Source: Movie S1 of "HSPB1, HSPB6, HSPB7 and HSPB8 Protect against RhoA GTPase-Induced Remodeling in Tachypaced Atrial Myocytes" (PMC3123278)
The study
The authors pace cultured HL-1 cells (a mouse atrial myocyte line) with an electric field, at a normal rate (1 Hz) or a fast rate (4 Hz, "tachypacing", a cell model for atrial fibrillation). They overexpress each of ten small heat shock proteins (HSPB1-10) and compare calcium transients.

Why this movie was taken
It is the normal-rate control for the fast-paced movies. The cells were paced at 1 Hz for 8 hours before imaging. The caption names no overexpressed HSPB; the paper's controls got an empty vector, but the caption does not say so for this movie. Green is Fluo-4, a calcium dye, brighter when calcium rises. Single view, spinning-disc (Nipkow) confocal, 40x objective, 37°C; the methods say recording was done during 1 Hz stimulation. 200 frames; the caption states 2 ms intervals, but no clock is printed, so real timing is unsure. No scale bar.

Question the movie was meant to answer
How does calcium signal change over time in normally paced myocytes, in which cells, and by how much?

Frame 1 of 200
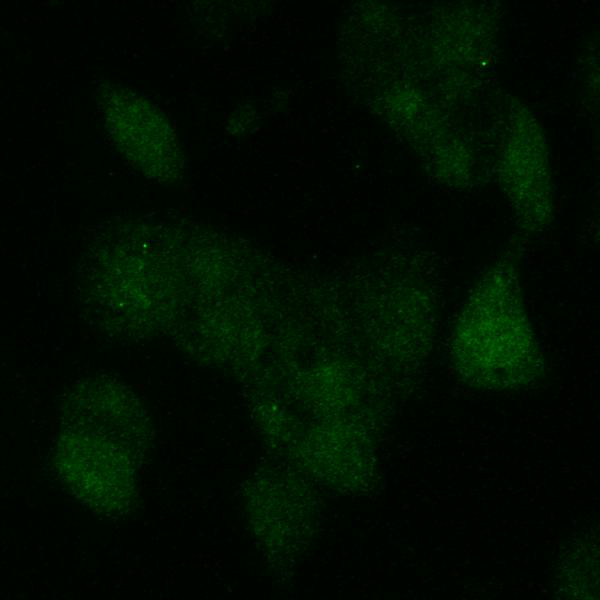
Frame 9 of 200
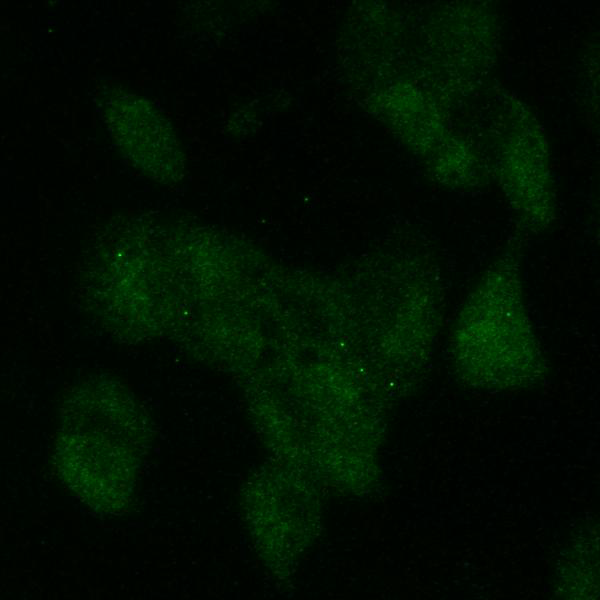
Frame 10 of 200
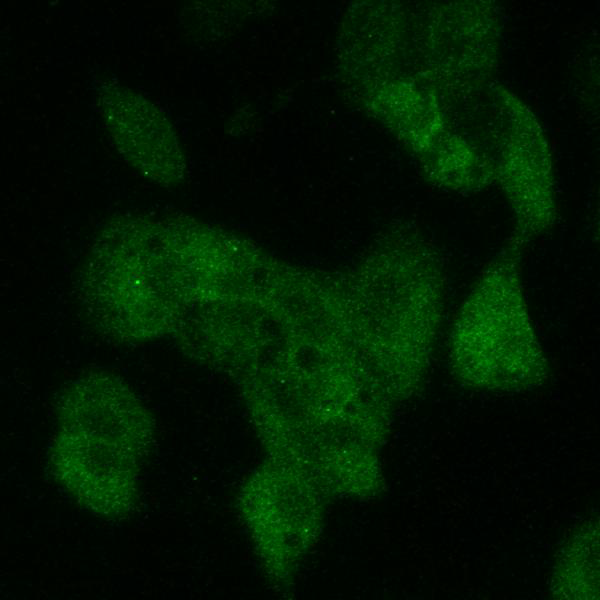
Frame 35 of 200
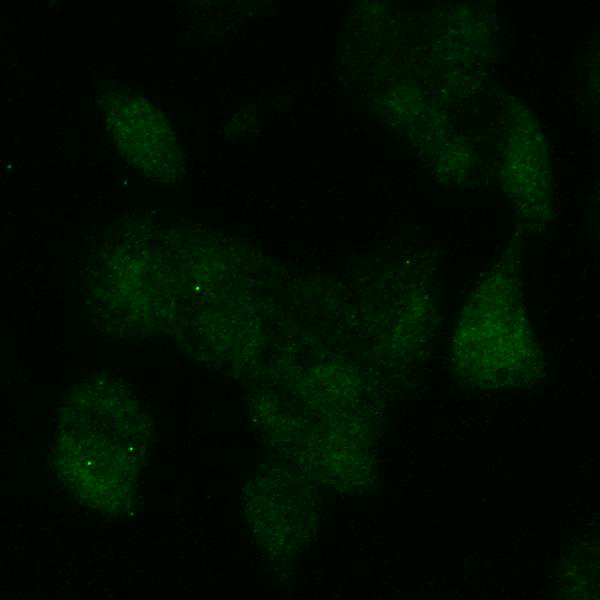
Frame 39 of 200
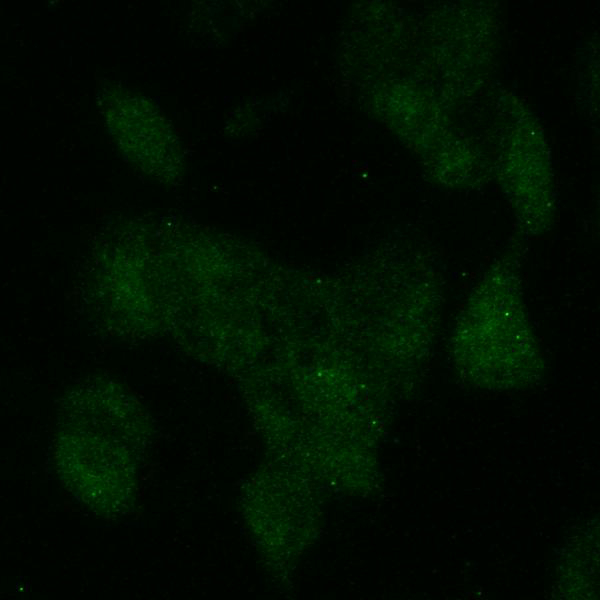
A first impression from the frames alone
Cells with brighter resting Fluo-4 tend to have smaller relative rises and slower recoveries. Seen: the tapered cell and spindle cell are among the brightest between beats (frames 1, 35, 95, 155, 186), yet they have the lowest measured peak/rest ratios in the notes (about 2.2 and 1.5-1.7) and the slowest recoveries. The dim cluster and lower tapering cell reach up to about 3.3-3.5 and recover sooner. Within the lower-left pair, the brighter lower cell is wider at half height (about 9 versus 7 frames). The notes treat brightness and speed as separate traits, but one variable could drive both. Established: Fluo-4 buffers calcium, so heavier loading can blunt and prolong transients, while high resting calcium or non-responsive dye lowers the relative rise. Inference: much of the apparent cell diversity may come from dye load or resting calcium rather than SERCA or ryanodine receptor differences. This affects the study's comparison, because the fast-paced movie combines a brighter baseline with a small rise. The sample is small, so the trend could be chance.

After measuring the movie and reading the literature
Brighter heart cells show smaller relative calcium rises
Cells that glow more between beats show smaller relative calcium-dye rises in five of six movies and slower fading in four of six, but the size trend also appears between points inside one cell, so it is partly a measurement effect, and the movies cannot tell whether dye load, resting calcium or cell state causes the rest.

Heart muscle cells loaded with a calcium dye flash once per beat. The first reader noticed that cells already bright between beats flash less, relative to rest, and fade more slowly, and proposed dye load or resting calcium as one cause. The tests that would decide the cause (loading series, calibrated dye, pacing pause) cannot be run on these movies.

The numbers for the named cells hold. The size trend holds in the main movie (rho -0.60, 19 cell regions) and in S2, S3 and S8; S9 is borderline and S4 not significant. The speed trend is weaker in the main movie. Nuclei are slower than their own cytoplasm in 15 of 15 cells, and in cytoplasm brightness does not predict width (rho -0.03; 0.38, p 0.11, by a second method). I first took the speed trend for a nuclear artefact. That was wrong for the fast-paced movies: with the slow part of each cell removed, brighter cells are still slower in S3, S4, S8 and S9 (rho 0.71 to 0.94), though not in S2.

How much is measurement? Inside one cell, brighter points also show smaller relative rises: 8 of 8 main-movie cells, and 7 of 7 testable after trimming the rim; 22 of 23 regions in four other movies, but only 13 of 16, weakly, in S4. Whole-cell dye load or calcium cannot vary inside a cell in this way. Shuffling the rises among cells gives a trend at least as strong, so division by rest is enough. Light that does not scale with calcium is the likely source; this is inferred.

Constant extra light cannot slow a transient, so the speed trend needs something else. Dye buffering predicts small and slow together, as in S8, S9 and S4 responders, but main-movie cytoplasm does not clearly show it. A mixture of protected and unprotected cells, higher resting calcium, or slow cells not reaching rest before the next beat would look alike. None was tested.

Brightness does not obviously account for the fast-pacing effect: a dim S2 cell (rest 42) reaches 1.67, a main-movie cell at rest 41 reaches 2.33, but dark levels differ and gain is unknown.

The paper reports F/F0 traces and means without cell-by-cell relations. Nearest known is the review on buffering; slow nuclear calcium is also known. What remains is a caution for these movies: F/F0 depends on where one measures, and brightness should be reported beside it.

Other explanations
DYE BUFFERING, about 20% as main driver of the speed link. For: added buffer lowers and slows the transient (review); ratio and width anti-correlate in S8 (-0.88), S9 (-0.72) and S4 responders (-0.71); log-log slope -1.6 in S8, -2.4 in S9, -1.3 in S3 and S2 (linear buffering predicts about -1); in S8 amplitude x width varies less (CV 0.30) than amplitude (0.54). Against: main cytoplasm shows no ratio-width link (-0.13, p 0.59) or a borderline one (-0.45, p 0.055); product not conserved there (CV 0.36 vs 0.37).
CELL STATE OR MIXED TRANSFECTION in fast-paced movies, about 30% for the speed link. HSPB plasmids were transiently transfected and enriched by CD8 selection, so protected and unprotected cells could share a field; unprotected cells could be bright, small and slow. No transfection marker is visible, so untested.
RESTING CALCIUM or INCOMPLETE RECOVERY, about 30%. Slow cells (half-width up to 16 of 30 frames) may still be decaying at the next beat, raising apparent rest and lowering ratio: reverse causation. Cannot be separated without a pause in pacing or a calibrated dye.
DYE SATURATION, about 5%: no maximum-fluorescence calibration. Clipped pixels excluded (up to 95% in one S2 ROI, 63% in S9 ROI c).
CHANCE: unlikely for ratio (5 of 6 movies at least borderline); possible for main-movie width.
FAST-PACING EXTENSION: S2 ratios are 1.12-1.67 and fast-part widths 13.0-17.5 at all brightness levels; an S2 cell at rest 42 has 1.67, a main-movie cell at rest 41 has 2.33. Brightness alone does not account for this, but dark levels differ (4 vs 16) and gain is unknown.

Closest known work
NEAREST: PMC6520234 (passages opened), review: indicators add calcium buffering; more buffer lowers amplitude and slows decay; uncalibrated diastolic calcium confounds transient size. Same principle; no cell-to-cell brightness relation.
PMC6373492 (passages opened): ventricular myocytes, Fluo-4; nuclear transient delayed and slower. Same as our nuclear result; no brightness analysis.
PMC4290493 (passages opened): adjacent mouse heart cells differ in kinetics, buffering named as one possible influence; resting brightness not related to it in the passages read.
PMC3596315 (passages opened): Fluo-4 HL-1 cultures with per-cell baseline, amplitude and duration; not correlated across cells in the passages read.
PMC7322130 (abstract only): background-subtraction error in Fura-2.
LEFT AS NEW: only the measured brightness-size and brightness-width relations in these HL-1 movies, inside and between cells.

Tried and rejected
My first account, that the speed link is only a nuclear artefact, failed in S3, S8 and S9 when the slow (nucleus-like) part was removed, and in S4. Also rejected: bleaching, drift, repeated frames, main-movie clipping, missing grey levels; a common black-level offset (needs about 27 grey levels in the main movie, 200 or more or negative elsewhere); cell edges as the cause of the within-cell trend (survives rim removal), although the rise-on-rest slope drops toward zero in several cells when the rim is removed. Cannot be run here: dye-loading series, ratiometric dye, calibration, pacing pause, transfection marker. In other movies nuclei were removed by a speed criterion, not by a nuclear stain. The stated 2 ms interval cannot fit 1 Hz beats 30 frames apart, so widths are in frames.

